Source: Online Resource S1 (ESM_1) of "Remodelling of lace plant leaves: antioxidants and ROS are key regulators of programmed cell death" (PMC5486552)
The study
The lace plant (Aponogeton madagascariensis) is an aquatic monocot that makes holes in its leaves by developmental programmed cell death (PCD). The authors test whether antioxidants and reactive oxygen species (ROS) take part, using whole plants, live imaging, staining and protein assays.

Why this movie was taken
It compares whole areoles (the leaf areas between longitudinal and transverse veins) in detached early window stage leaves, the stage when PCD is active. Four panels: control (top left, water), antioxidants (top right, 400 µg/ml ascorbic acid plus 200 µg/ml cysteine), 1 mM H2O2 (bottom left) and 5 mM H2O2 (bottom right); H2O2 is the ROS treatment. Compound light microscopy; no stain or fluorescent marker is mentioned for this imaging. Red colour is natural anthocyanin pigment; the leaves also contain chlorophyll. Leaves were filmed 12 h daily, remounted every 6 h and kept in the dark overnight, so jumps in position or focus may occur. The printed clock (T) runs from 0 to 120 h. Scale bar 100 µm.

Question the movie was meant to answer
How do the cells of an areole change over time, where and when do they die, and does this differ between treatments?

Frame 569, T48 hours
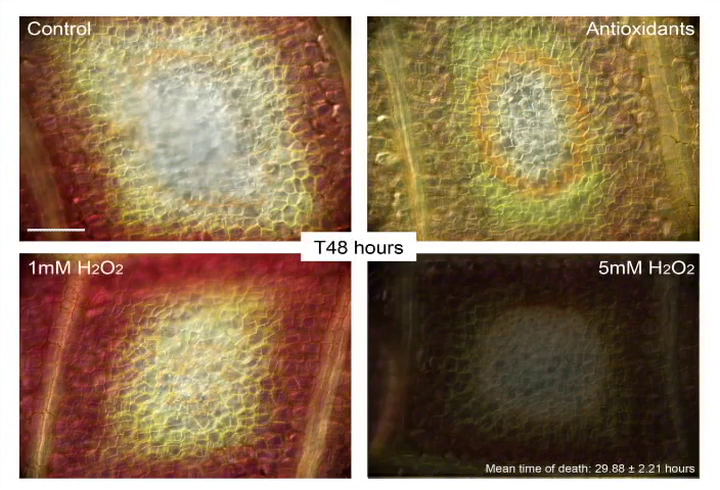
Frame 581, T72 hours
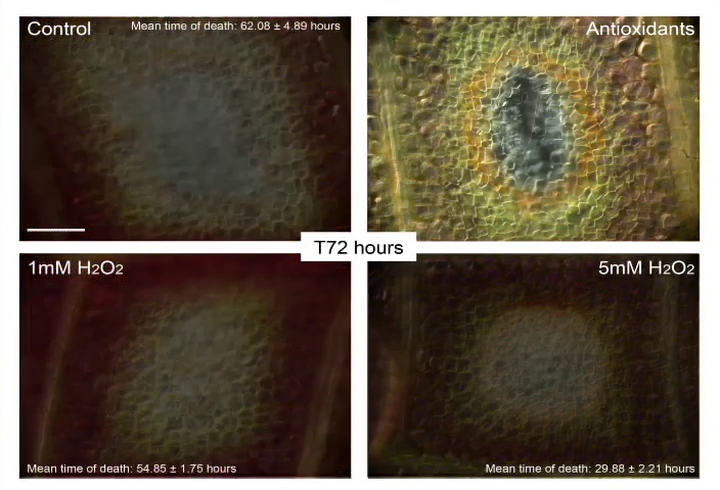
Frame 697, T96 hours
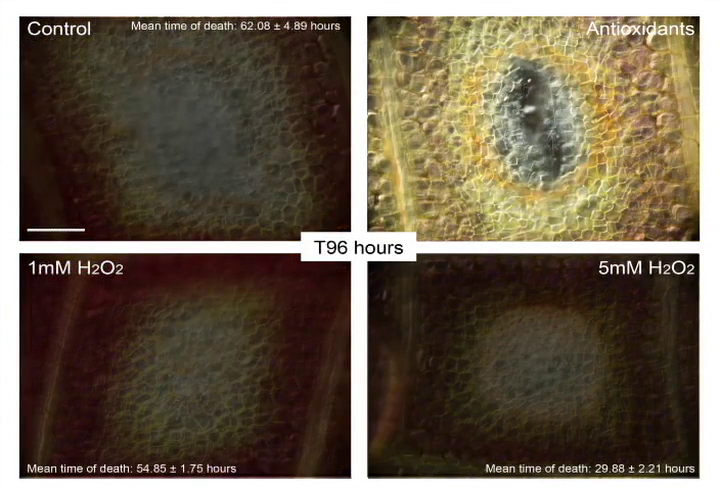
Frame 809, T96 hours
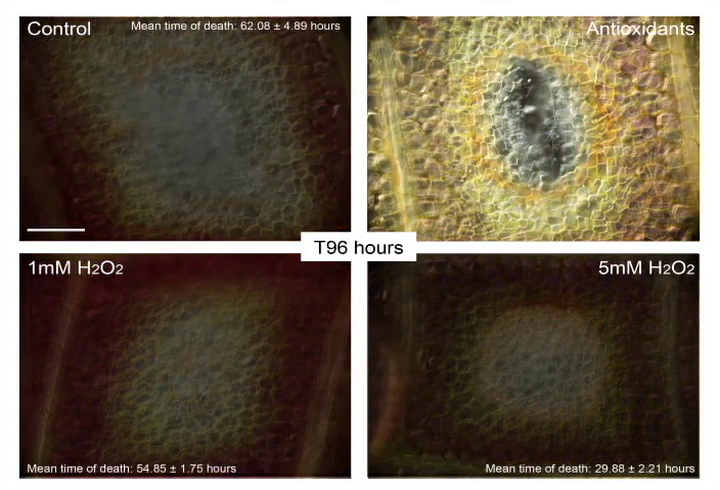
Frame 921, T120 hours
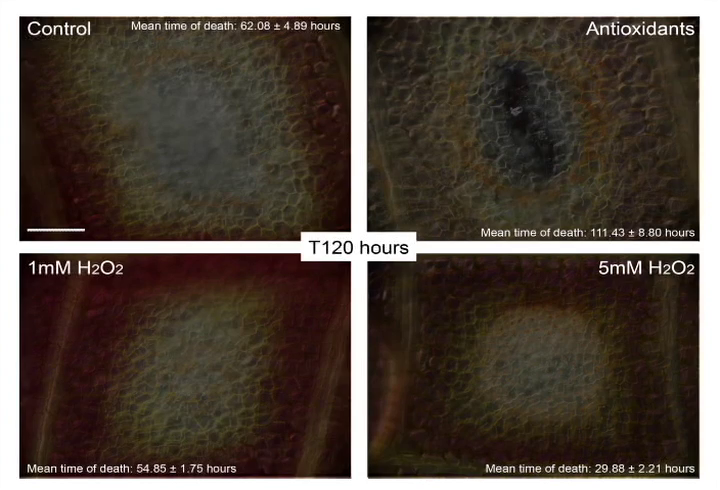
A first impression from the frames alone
Growth of living tissue may tear the dead core open along its long axis. A smooth dark band at T72 becomes a sharper cleft at T96–T120, running roughly parallel to the veins and bending to the core's edge at one end. It contains a bright fleck that persists. Earlier notes measured slightly more tissue expansion across the areole than along it, and a cleft roughly perpendicular to the greater stretch is what tension would produce. Perforation may therefore need mechanical pull from growing neighbours as well as wall digestion. The cleft may instead be a fold or sunken tissue, and remounting could have torn weakened walls.

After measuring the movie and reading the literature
Dead leaf patch splits as veins spread
In the one antioxidant-treated leaf patch filmed long enough, the dead centre split along its length and its two halves moved apart about as far as the surrounding tissue widened. Whether growth tore it or digestion had already freed it is untested.

Lace plant holes start when cells in the middle of an areole die and their walls are digested. The question is whether the dark line in the dead core of the antioxidant leaf is a real split, and whether growth pulls it open.

What cannot be answered comes first. No force was measured, nothing shows a hole right through, the leaf was remounted every 6 h, and there is one areole. The second movie appears to show the same one.

The line is real. The core is bright at T36-48 and holds a dark band from T72. Because darkness may be optical, I measured movement. Block matching works well in the surrounding tissue and fails on wrong-panel and mirrored controls. From T48 to T96 the tissue stretched 14% across the cleft and 7% along it, but this difference is absent at T96-120.

Inside the core there is a step. At T72-96 displacement changes by 9.5 px within one 10 px bin and hardly at all elsewhere; at T48-72 it changes by 13 px over two bins. The dead halves do not stretch and the step tapers at both ends. Synthetic images show that the method tells a jump from a smooth stretch. A fold should bring the sides together; here they part by roughly 30-40 um. The step is clear in two of four intervals, weaker at T96-120, and no larger than noise at T36-48. None of eight intervals in the other three leaves shows a clean step, though three are too noisy to judge.

The bookkeeping links the split to widening. In T72-96 the vein sides part by 8.0 px at core level and the centre opens by 8.7; in T96-120 by 2.6 and 3.3. Tissue beside the core adds nothing, while rows below spread their widening evenly. So the wider frame, not the nearest neighbours, accounts for the gap.

Widening is not enough, however. The control leaf widened as much at T12-24, and by 9.2 px at T36-48 after its core had whitened, without a clean step. Weakened walls must matter, and halves freed by digestion and carried apart would move in the same way as halves torn apart.

The paper prints the cleft at T133; Fig. 5 gives only death times, and I found no discussion of the cleft. Earlier work says central cells 'break away' and walls vanish within a day. Gaps perpendicular to tension are known in an Arabidopsis adhesion mutant. What is left as new is the geometry and the bookkeeping in one areole. Arresting growth, or cutting the dead core early, would test the cause.

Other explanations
1. Wall digestion, with halves carried apart passively: about 45%. Walls nearly vanish within 24 h of membrane collapse, which fits the timing, and the control shows that widening alone does not split a core. It predicts the same movement; only a force or cutting test separates it from tearing.
2. Remounting or coverslip pressure made the first break: about 25%. Leaves were remounted every 6 h and the break falls between T48 and T72, unobserved. Later opening tracks areole widening, so it is unlikely to be the sole cause.
3. Fold or sunken tissue: about 8%. A fold should draw the sides together; they part by 23 px. A blurred pane at high magnification means an unbroken lower layer or cuticle is not excluded.
4. Antioxidant- or detachment-specific effect: cannot tell. The control at T54 shows no cleft, but its leaf was about to die.
5. Display effect: the darkness alone is not evidence of a hole, since this lab uses DIC, where empty field can look dark (established knowledge). The displacement step does not depend on darkness.
(Rivals 1-2 and tearing can act together, so figures need not add to 100.)

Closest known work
Nearest: PMC3118178 (opened by keyword). Same species: centre cells of the window 'have begun to break away, forming a hole'. Left as new: in one areole, the parting is an in-plane step along a line, its direction relative to tissue stretch, and its size against areole widening.
PMC3466136 (opened by keyword): wall disappearance within 24 h of membrane collapse; same stage, no mechanics in passages read.
PMC5963923 (opened by keyword): Arabidopsis qua1 gaps open perpendicular to tension and grow with the tissue. Same principle; living adhesion-mutant tissue, with a water-potential test of tension that is lacking here.
PMC8361799, PMC6817616, PMC9934333 (opened by keyword): no tearing found.
PMC11976825, PMC6218008 (search result only): stem cracks from growth conflict; crack-measuring method.
Not available: Gunawardena 2004 and 2007 lace plant anatomy papers, which may describe tearing.

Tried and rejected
Brightness as proof of a hole: rejected. First bootstrap errors of 0.000 looked too good, so I re-tested with wrong-panel and mirrored controls, which fail as they should. A check extrapolated jumps used fits spoiled by bad blocks (false flank strains 0.19-0.29); replaced by robust medians.
Measurements against or weakening the reading: T96-120 stretch is not greater across; its step is spread over 20 px; T24-36 in the core is unusable; the T36-48 centre step is no larger than in controls; in T48-72 a third of the widening is not in the cleft; the rows above the core at T48-96 give 3.4 px in the centre from only 8 blocks (scatter 2.5), the above-core row at T96-120 failed (total -9.2), and at T72-96 the above-core centre took 2.8 of 6.9 px with scatter 4.0, so the comparison rests mainly on the rows below the core. The control widened as much without a step at T12-24, though noisily (one bin -4.6, next +4.2), and by 9.2 px at T36-48. ESM_2 displacement values are erratic and not used.

